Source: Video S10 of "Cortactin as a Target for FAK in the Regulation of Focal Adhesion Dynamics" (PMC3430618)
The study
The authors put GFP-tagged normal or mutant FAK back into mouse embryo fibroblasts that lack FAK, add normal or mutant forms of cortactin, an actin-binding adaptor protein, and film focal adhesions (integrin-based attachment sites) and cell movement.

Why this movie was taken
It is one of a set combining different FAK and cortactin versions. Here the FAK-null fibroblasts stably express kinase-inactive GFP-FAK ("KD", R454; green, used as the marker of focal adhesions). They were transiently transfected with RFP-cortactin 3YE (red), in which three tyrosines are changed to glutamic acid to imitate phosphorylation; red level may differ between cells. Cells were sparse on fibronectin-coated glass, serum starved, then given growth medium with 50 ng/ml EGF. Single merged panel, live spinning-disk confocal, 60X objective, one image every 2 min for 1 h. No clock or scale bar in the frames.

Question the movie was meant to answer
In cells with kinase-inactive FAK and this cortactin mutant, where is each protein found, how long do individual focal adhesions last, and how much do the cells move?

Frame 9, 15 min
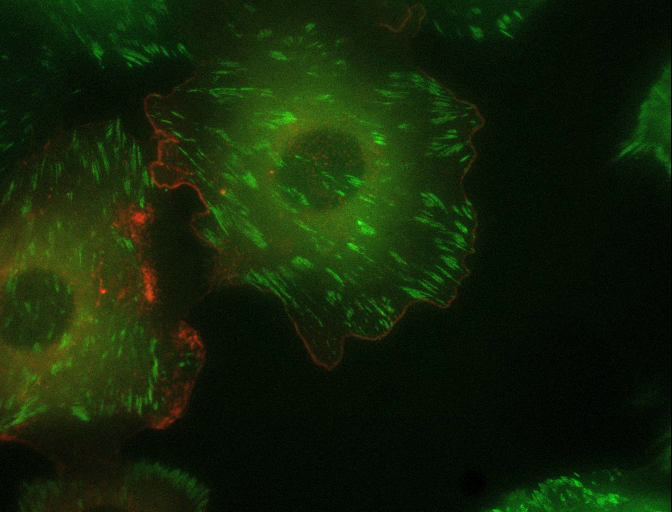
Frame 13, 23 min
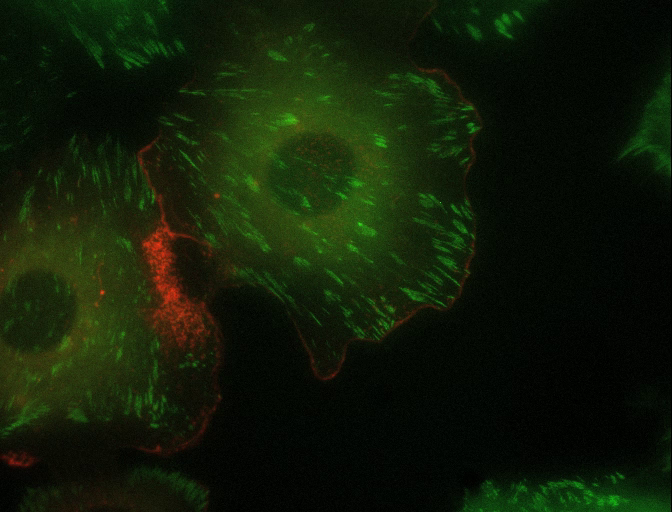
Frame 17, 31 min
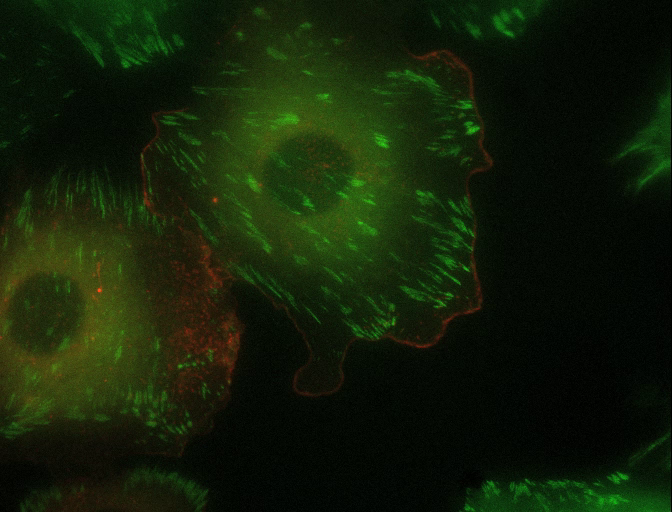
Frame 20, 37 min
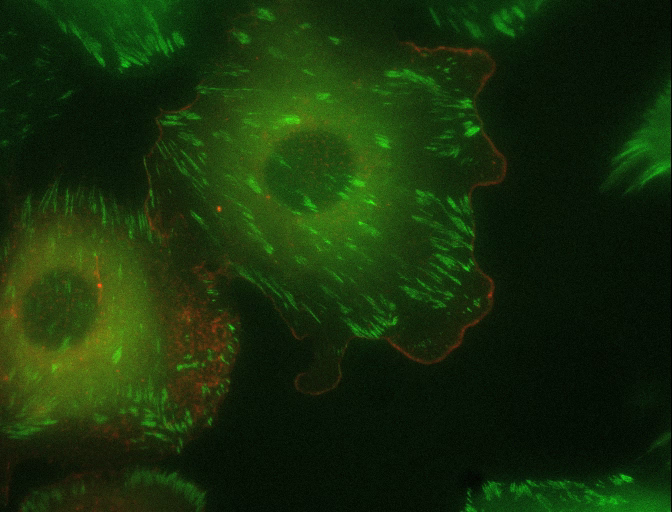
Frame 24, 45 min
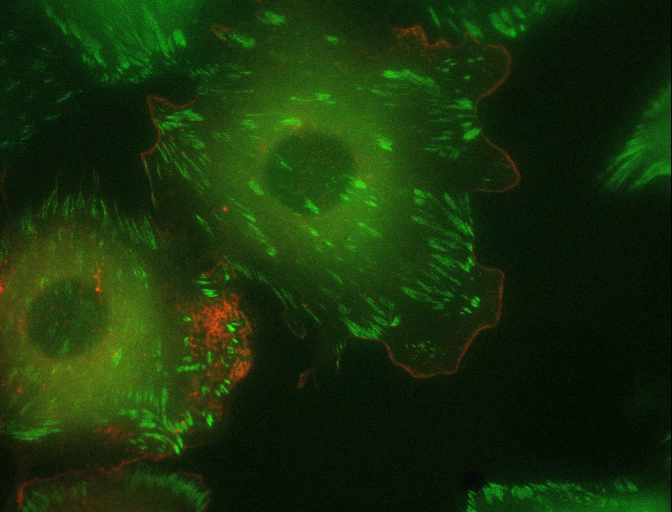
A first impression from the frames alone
The advancing front leaves successive rows of kinase-dead FAK adhesions that persist and enlarge, like a record of its pauses. Seen: the original marginal plaques are followed by small spots in the new lobe at 12-15 min, a second row just behind the stalled edge at 33-37 min, and further spots outside it by about 50-56 min. The early spots grow into a conspicuous transverse row still present at 60 min, and the cluster at the corner nearest the central cell enlarges into some of the cell's strongest plaques. Established: FAK-Src signalling promotes adhesion turnover. Inference: when clearance is slow, a pulsatile edge leaves its history as bands, so assembly is tied to pauses while removal is not tied to advance.

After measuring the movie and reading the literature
Lasting adhesion rows, but not simple pause marks
In one spreading cell with kinase-inactive FAK, most attachment sites laid down behind the edge stay and enlarge, but they appear and survive as well when the edge advances as when it pauses, and part of the oldest row disappears, so the rows are not a reliable record of pauses.

The test the claim needs is whether adhesions are born at pauses. It could be run in one cell with one pause, and it came out against the claim. Births per frame were 1.2-1.6 in the first advance, 1.6-2.0 in the stall and 2.1-3.0 in the second advance, with no correlation with edge speed (p at least 0.49). Births at a locally slow edge were 14-18 of 39-52, or 0.35-0.40, when 0.31 of the edge-time was slow. A weak pause effect remains possible, since near-edge births were somewhat denser in the stall than in the first advance.

The picture behind the claim is largely there. The edge advances over frames 3-15, stops for frames 15-22 and advances again. Adhesions left behind stay fixed to the substrate. Of those detected in the first advance and the stall, 13 of 15 and 12 of 13 sites still hold signal at the end, though unbroken tracks are only 8 of 15 and 8 of 13. Enlargement survives normalisation to the neighbouring cell, despite a display that brightens late.

The rows do not read as a list of pauses. The conspicuous transverse row formed spot by spot during advance and lies along its direction. Only the row at the stalled edge fits a pause mark, and a still edge stacking its births explains that (inference). The side part of the original margin was lost: 4 of 5 adhesions followed there were gone before frame 22, without sliding away. So removal does occur during advance, although the lower part of that margin persists.

Slow clearance ranks as expected: the fraction of new adhesions lasting at least 15 frames was higher in 3 of 3 mutant-FAK movies (0.32-0.42) than in 3 of 3 normal-FAK movies (0.01-0.23). At 10 frames one normal-FAK movie overlaps, so the separation is modest. These are one or two cells per movie. Small adhesions follow the edge in a normal-FAK control too, but fade. That loss of kinase activity causes retention in this cell is untested; it rests on the paper's lifetimes, about 38 min against 17 min (Fig 9A; also Fig 2).

The nearest known paper, Alexandrova et al., saw new adhesions during both advance and retraction. Hu et al. saw adhesions widen beneath a pausing lamellipodium. The source paper, in the parts read, reports persistence but not rows or pauses. What is left is a one-cell example of known behaviours, without a second adhesion marker, and the loss of part of an old margin as a weak loose end.

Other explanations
1. Pauses trigger assembly and bands record them (first reader).
For: row 2 appears only at the stalled edge; the small near-edge excess above.
Against: 1 pause only; no birth-speed relation; row 1 formed during advance and lies along it; 4 of 5 followed adhesions of the older side margin were lost. About 0.12 in strong form.

2. Enlargement is display gain or GFP-FAK accumulation rather than adhesion growth.
For: background triples; only GFP-FAK is imaged; central-cell area falls about 20%, so the normalisation is not perfect.
Against: the rise is many-fold after normalising and area also grows. The paper argues that paxillin and FAK kinetics agree, from earlier work, and shows live-marker co-localisation for FAK WT. About 0.08 as the main cause.

3. Cortactin 3YE or contact with the neighbour.
For: the strongest corner cluster lies next to the central cell.
Against: FAK WT+3YE (S7, one movie) clears adhesions fastest. Contact cannot be tested in one cell. About 0.05.

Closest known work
Nearest: PMC2535565 (Alexandrova 2008; opened at passages). Advance is alternating steps of lamellipodium protrusion and lamellum advance linked by new adhesions; the boundary co-localises with the most peripheral adhesion row; new adhesions appeared 'during lamellipodial advance as well as during its temporal retraction'. Same: births not tied to non-advance. Differs: paxillin, seconds time scale, normal FAK. It discusses Giannone 2007 (cited there, not opened) as the opposing view.

PMC3430618 (source; opened): same cells; long GFP-FAK lifetime, no spatial or edge-speed analysis.

PMC4167701 (Hu 2014; opened at passages): filopodia shaft adhesions mature and widen when the lamellipodium pauses at them. Same: row 2 strengthens in the stall. Differs: beta3-integrin, filopodia, normal FAK.

PMC5311912 (search entry only): knock-out and R454 MEFs in 3D; different question.

Left as new: only a one-cell example of both behaviours together.

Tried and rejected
- Preferential survival of stall-born adhesions: tested, no difference.
- Sliding as the reason for loss of the old margin: little displacement, and a wider window falls too.
- First two edge detectors failed: internal gaps, out-of-focus haze. Replaced by a gradient edge checked by overlay.
- A first birth count missed the upper corner of row 2; repeated with a larger box, same conclusion.
- Initial-adhesion survival for the S10 lobe box (0.00) discarded because the box catches the neighbour's trailing adhesions.
- Peak-tracker lifetimes break often, so absolute values are too short; only between-movie ranking was used.
- The first registration script failed and was rerun.

